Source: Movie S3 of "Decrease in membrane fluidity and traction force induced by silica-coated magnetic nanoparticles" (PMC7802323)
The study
The authors treat human embryonic kidney 293 (HEK293) cells with about 50-nm silica-coated magnetic nanoparticles that have a cobalt ferrite core and contain a rhodamine dye, MNPs@SiO2(RITC), and examine biophysical properties of the cells.

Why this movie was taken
It is one of three matching movies (untreated, 0.1 and 1.0 µg/µL) used to track individual cells. This one is the high dose, labelled "1 µg/ul MNPs" in the frame. Cells were treated for 12 h on a dish, then seeded sparsely on a fibronectin-coated array of submicron PDMS pillars (900 nm wide, 1 µm tall, 1.8 µm spacing) and filmed on a live-cell movie analyser. Single greyscale panel, apparently transmitted light; no fluorescent marker is shown. The printed clock runs from 00:00 to 24:00 (hr:min) over 73 frames, so about 20 min per frame (the methods mention 5-min intervals for 6 h, which does not match). Scale bar 100 µm. The paper does not say what the textured background is.

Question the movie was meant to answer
How do individual cells given the high nanoparticle dose behave and move on the pillars over 24 h?

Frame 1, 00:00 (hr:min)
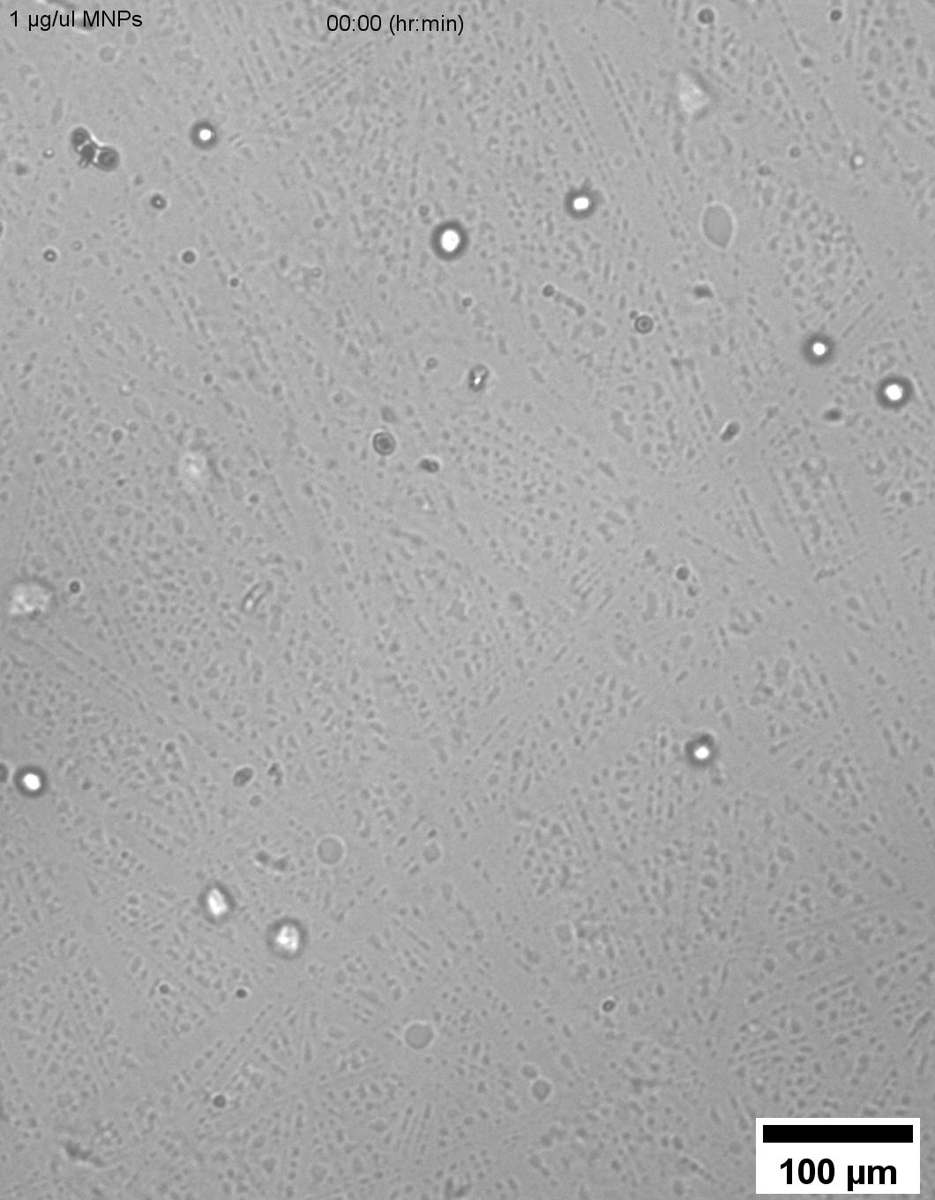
The system is a sparse population of HEK293 cells, epithelial-like cells that normally attach by binding fibronectin through integrins. Integrin clusters link to actin, actin polymerisation pushes out lamellipodia, and myosin II pulls against the adhesions so that the cell spreads and crawls. Here the fibronectin sits on flexible PDMS pillars, so each adhesion must form on a pillar top and pull on it. These cells spent 12 h with a high dose of silica-coated magnetic particles; uptake of these 50-nm particles is thought to depend mainly on endocytosis [PMC8628397]. The experiment asks whether that load changes how they adhere, spread and move.

At the start, most cells are still rounded and barely attached: about nine compact, strongly refractile bodies, roughly 10–20 µm across with their dark rims, lie well apart, and none shows a clear lamellipodium. That fits recent seeding, when cortical tension still holds cells round, but it also fits poor adhesion or injury, and one frame cannot separate these. Three duller, broader cells, one near the top and two toward the left, have probably already begun to flatten, so attachment started before the first frame. A few pale, smooth discs with little contrast could be swollen or lysed cells or detached blebs; small dark bodies may be fragments or particle aggregates. The mottled texture is much coarser than the 1.8 µm pillar spacing, so it probably reflects the substrate, perhaps clumped pillars, rather than cells.

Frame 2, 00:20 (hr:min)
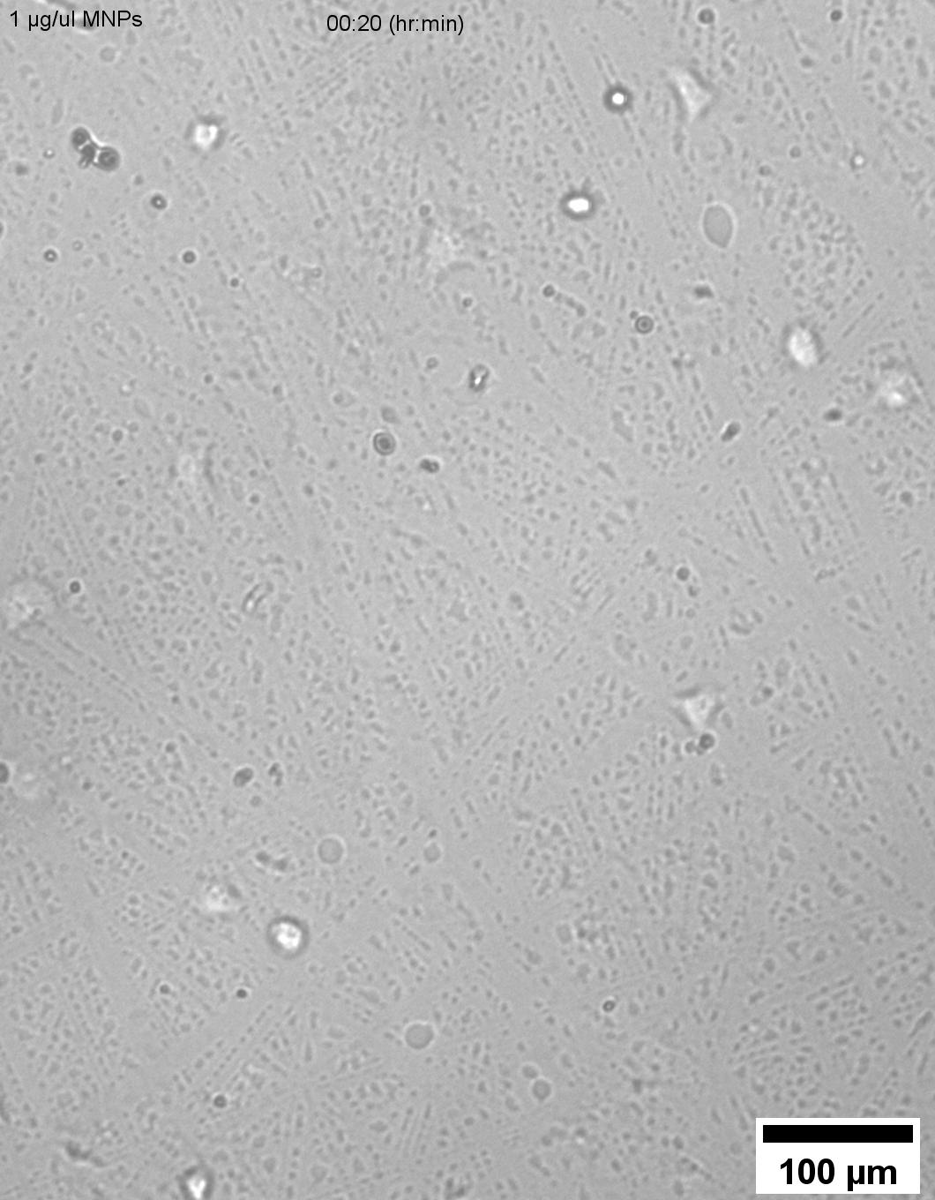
The cells are attaching and starting to spread, so poor adhesion or injury no longer explains most of the round shapes at the start. Of the nine compact cells, about six have flattened into paler, broader or irregular patches within 20 min. Two cells, one near the top that was already flat and one right of centre, now have pointed corners, which suggests a few strong adhesions with contractile actin pulling the edge between them. Probably integrins have engaged fibronectin on the pillar tops and actin-driven protrusion is overcoming cortical tension. This much flattening shows that the particle load does not block early spreading, though its rate can only be judged against untreated cells.

Spreading is uneven: one cell has only elongated slightly and another stays round. Two new refractile cells have appeared; one is still round and probably settling, while the other, at the lower edge, already tapers. The pale discs and most small dark bodies have not changed, which favours debris or dead remnants.

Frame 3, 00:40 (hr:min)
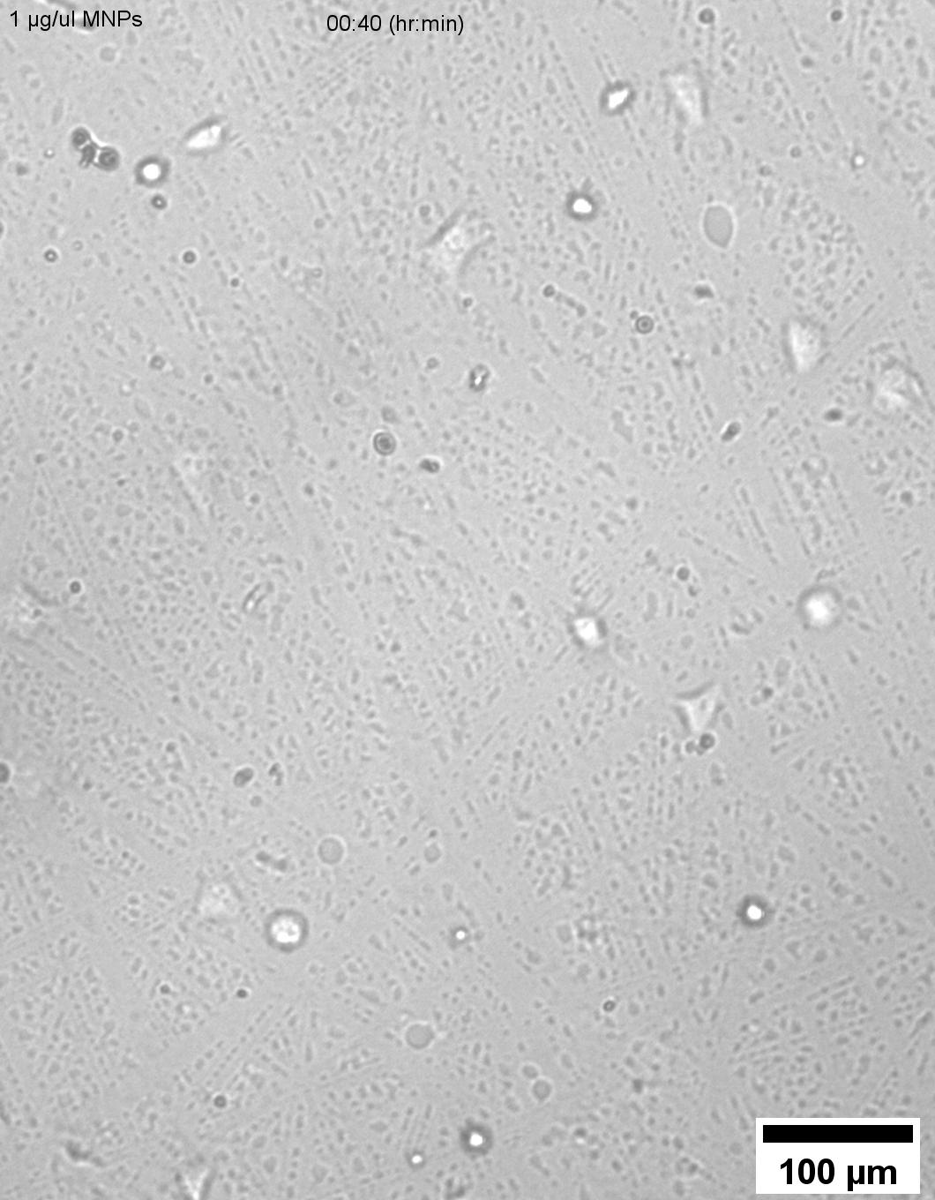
The population is still landing while the earlier arrivals go on spreading, so the cells are at different stages of attachment. At least five refractile cells now sit on previously empty substrate, far from any possible parent, so they most likely settled from the medium rather than arose by division. One is already angular, so it probably gripped the pillars within 20 min, while another is blurred and round and probably still sits above them.

Among earlier cells, a dull patch in the upper field has become a many-cornered cell with inward-curving edges. A neighbour has stretched into a spindle, and the small round cell near the top has begun to elongate. Such shapes fit actomyosin tension strung between a few adhesions, though no marker shows this directly. The lower round cell and the compact cell below the top one have barely changed.

Attached cells have reshaped largely in place, so this is spreading, not yet clear migration. Because landing is staggered, the clock does not give each cell's attachment time.

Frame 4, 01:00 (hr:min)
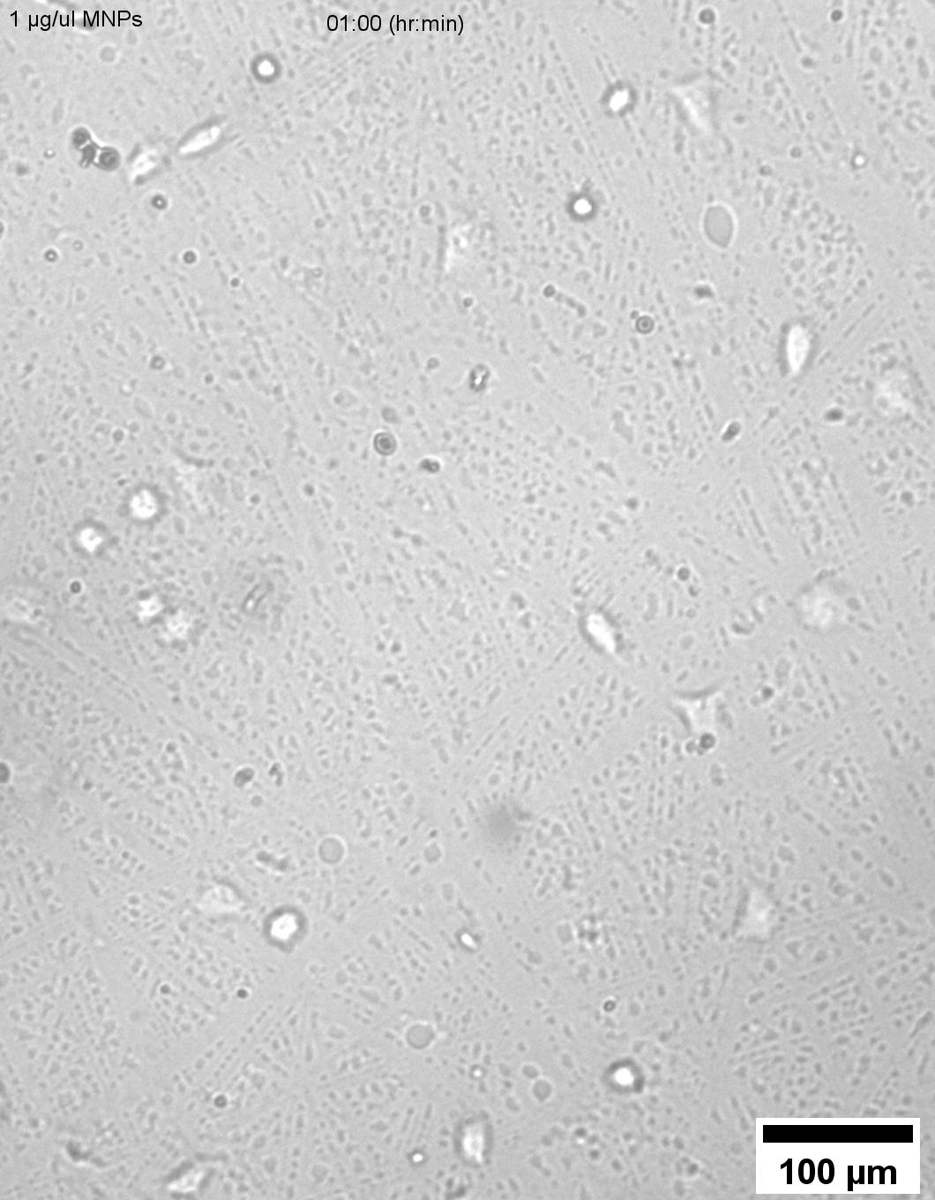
Attachment is still advancing, but some cells now lose spread area, so spreading is reversible. A group of four refractile cells has landed within roughly 100 µm of each other on the left. They probably settled together from the medium, and their uneven outlines suggest early contact with the substrate. Two more compact cells have landed elsewhere. The blurred round cell right of centre and the small round one below it have both flattened into dull patches within 20 min, so the particle load still permits fast spreading.

In contrast, the many-cornered cell in the upper field has narrowed and lost its corners, and a broad cell on the right has pulled into a brighter, thicker spindle. Probably some adhesions let go while actomyosin kept pulling, though softening of the actin edge could look similar.

The round cell beside the wide dark pair has become a spindle, and the lower round cell is now slightly angular. The compact cell below the top one has barely changed for three frames, so it may be poorly adherent. Displacements remain small.

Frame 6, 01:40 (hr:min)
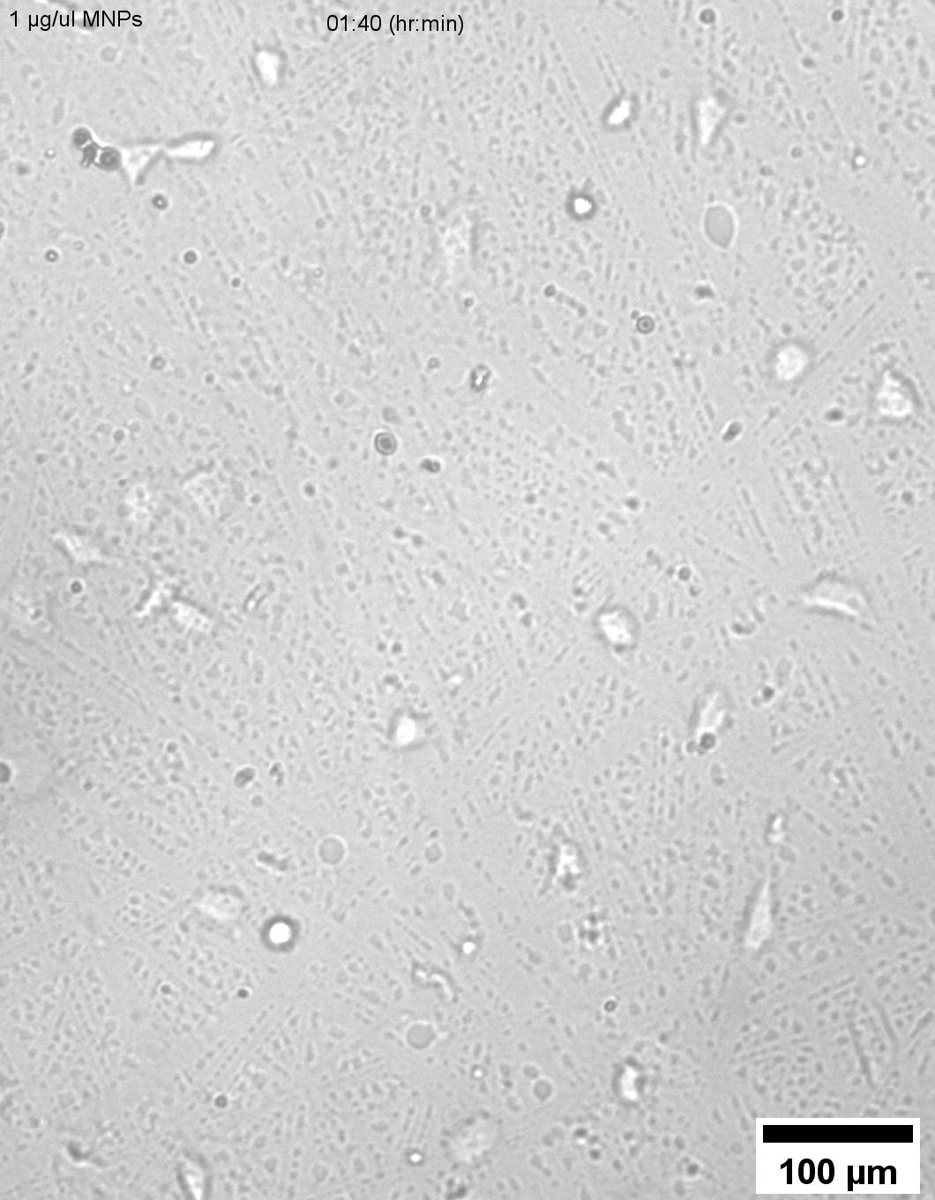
Spreading now reaches most of the population, and cells already attached are remodelling rather than simply growing wider. The four cells that landed on the left have lost their compact shapes within 40 min, becoming two granular patches and two irregular or pointed bodies. The round cell near the upper left edge held out until the last 20 min, then became pear-shaped. A new round cell near the centre turned angular within 20 min of appearing, so landing continues.

Shape is still reversible: the spindle on the right has shortened into a broad oval, while the cell with inward-curving edges has narrowed. A broad patch on the right has drawn into a crescent and another cell has a long taper, suggesting uneven protrusion and contraction, though neither has clearly travelled. The upper-left pair now appear to touch, possibly an early cell–cell contact.

The lower round cell has lost its angles and is smoothly round again, so its earlier grip was probably weak. The compact cell below the top one remains unspread.

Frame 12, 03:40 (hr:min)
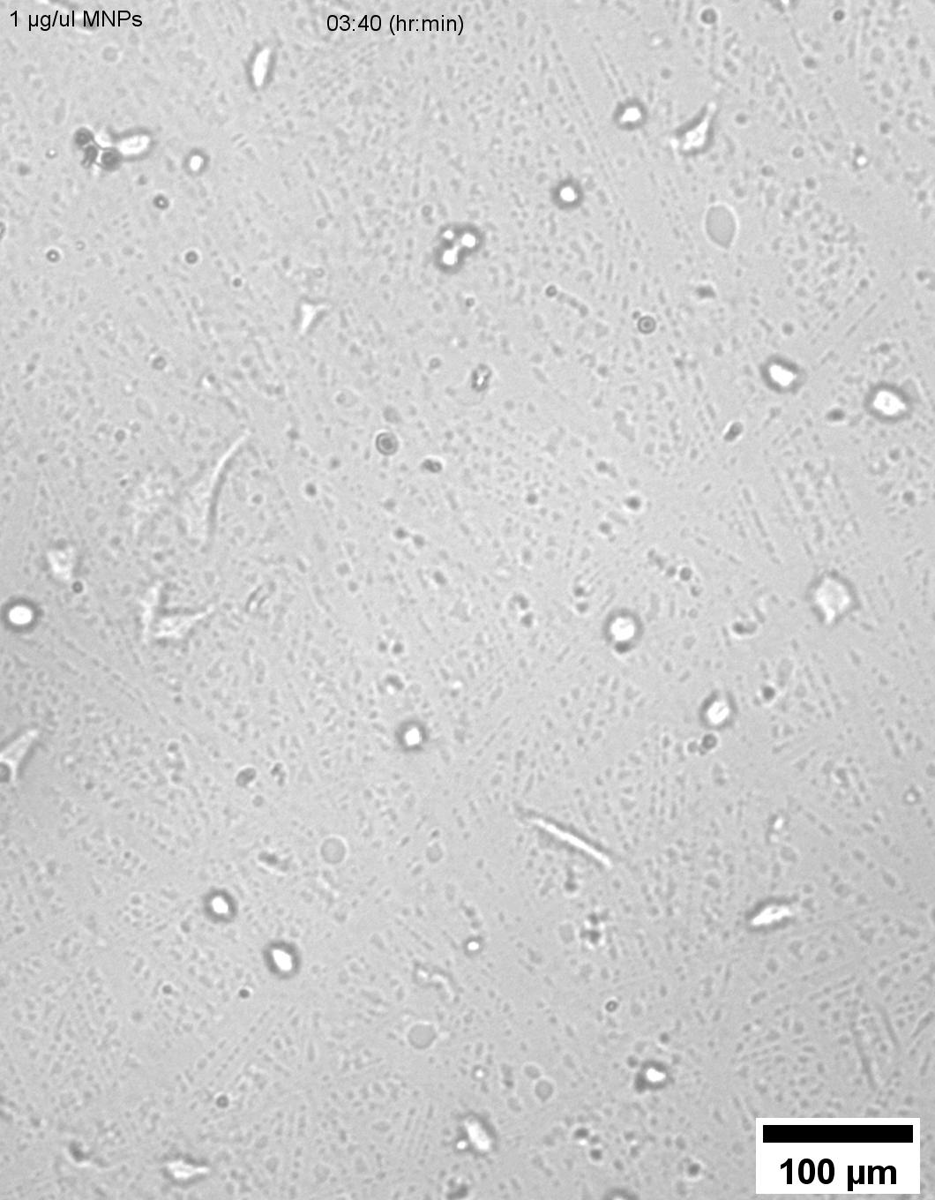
The population is splitting: some cells lose spread area while others stretch further. The clearest event is a probable division. The broad cell in the upper centre rounded up between 02:00 and 02:20, stayed round for about an hour, then split into two main bodies and at least one smaller one by 03:40. That timing fits mitosis, in which cells disassemble most adhesions and stiffen the cortex. The extra body could be a bleb or a third daughter, and apoptotic fragmentation is not excluded.

Elsewhere, the patch beside the lower round cell compacted gradually over about 80 min, and several cells on the right and centre also shrank. With no split yet, these look more like adhesion loss under actomyosin tension, though a left-edge cell that rounded within 20 min could be entering mitosis.

Meanwhile one irregular cell drew out into a rod roughly 70 µm long, and a left-hand cell grew a long taper, so firm anchorage persists. The lower right spindle reoriented, but net travel remains short. Without the untreated movie, none of this can be assigned to the particles.

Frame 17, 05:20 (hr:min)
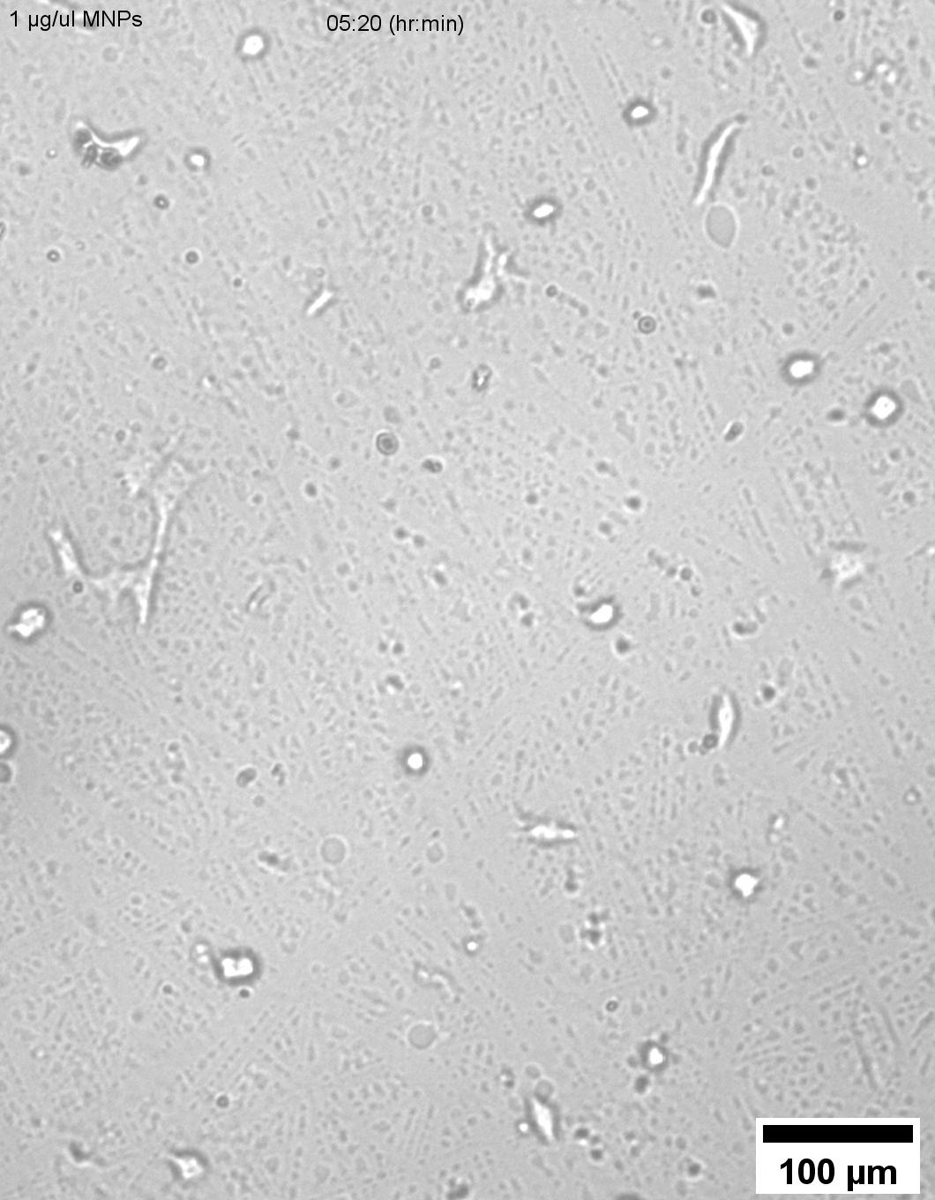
Daughter cells are re-attaching, neighbours are joining, and clear migration has begun. The upper-centre cluster did not disintegrate: its bodies drew into one irregular clump between 04:20 and 05:00, the small third body included, then put out branched processes by 05:20. Respreading after rounding favours mitosis over the apoptotic fragmentation I left open, though the third body stays unexplained. The left-edge rounded cell also divided, appearing as two bodies at 04:20 that stayed together and became irregular. The particle load therefore does not stop these cells completing division.

On the left, the spread cells bridged their gap with long processes and now form a connected chain. Below them, two compact cells about 55 µm apart came into contact within 40 min and stayed together without spreading. Cadherin adhesion could hold such contacts, since HEK293 cells make N-cadherin [PMC5936767].

A bottom-centre cell travelled about 45 µm, roughly 25 µm/h, so travel is no longer always short. The rod pulled in one end, shortening to about 40 µm, and the lower right spindle rounded up, probably as adhesions released under actomyosin tension.

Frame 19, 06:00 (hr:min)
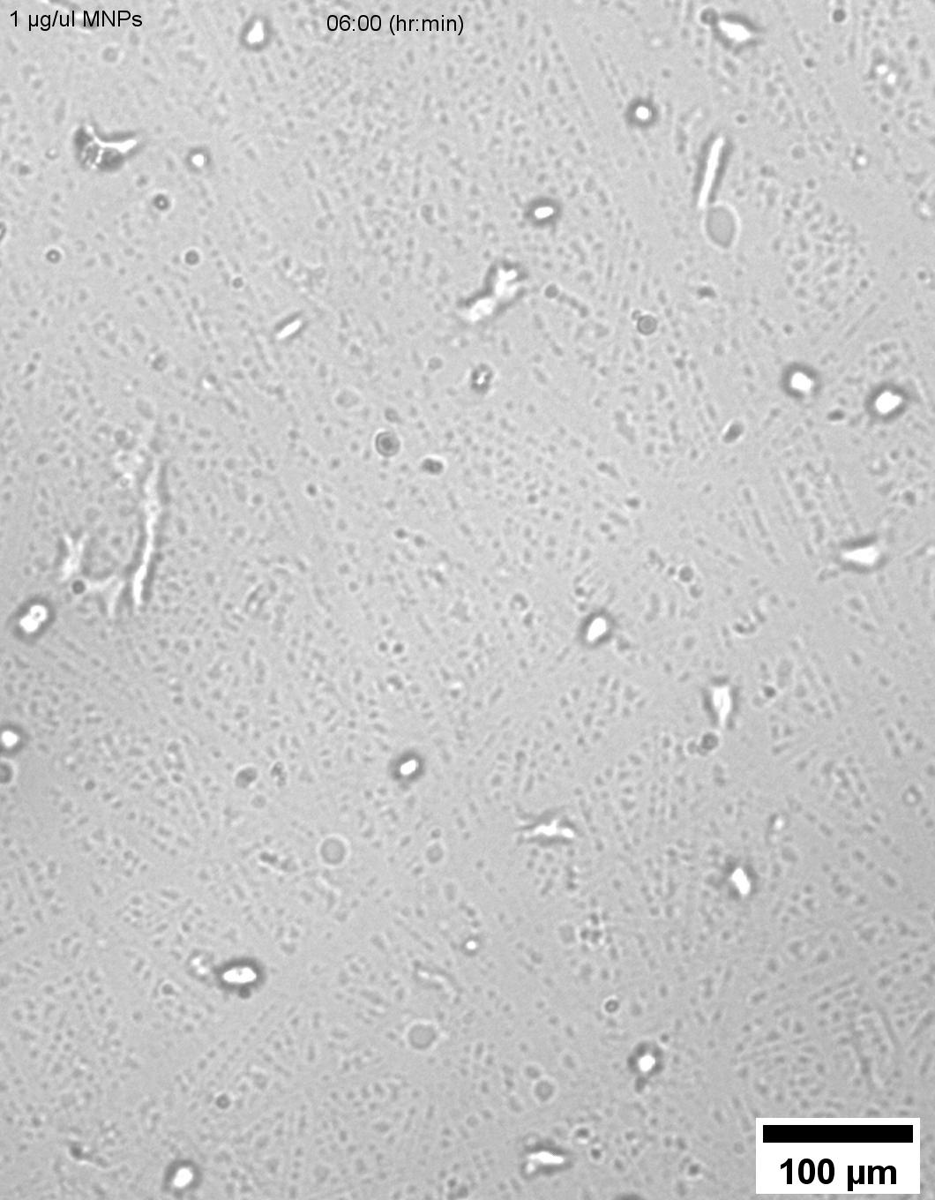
Retraction now outweighs new spreading, while the cells that move do so in bursts. The upper-centre clump, probably made of daughter cells, has withdrawn its branched processes into a compact, two-lobed body, so its respreading was temporary. A pale, flat cell on the right drew into a bright wedge over 40 min, and the long cell at the upper right pulled in its upper end while its lower end stayed put. Actomyosin probably shortened these cells as their weaker adhesions released.

The left-hand chain is loosening: one member has narrowed into a straight rod about 95 µm long, and its bridge to the lower cell is no longer clear. Any cadherin contact there is not yet stable.

The short spindle left of the clump moved about 27 µm along its axis, and the bottom-centre cell about 26 µm while turning sideways. Both made most of that movement in the first 20 min, then nearly stopped, as expected if travel depends on sudden rear release. Another cell now has a broad front and tapered tail.

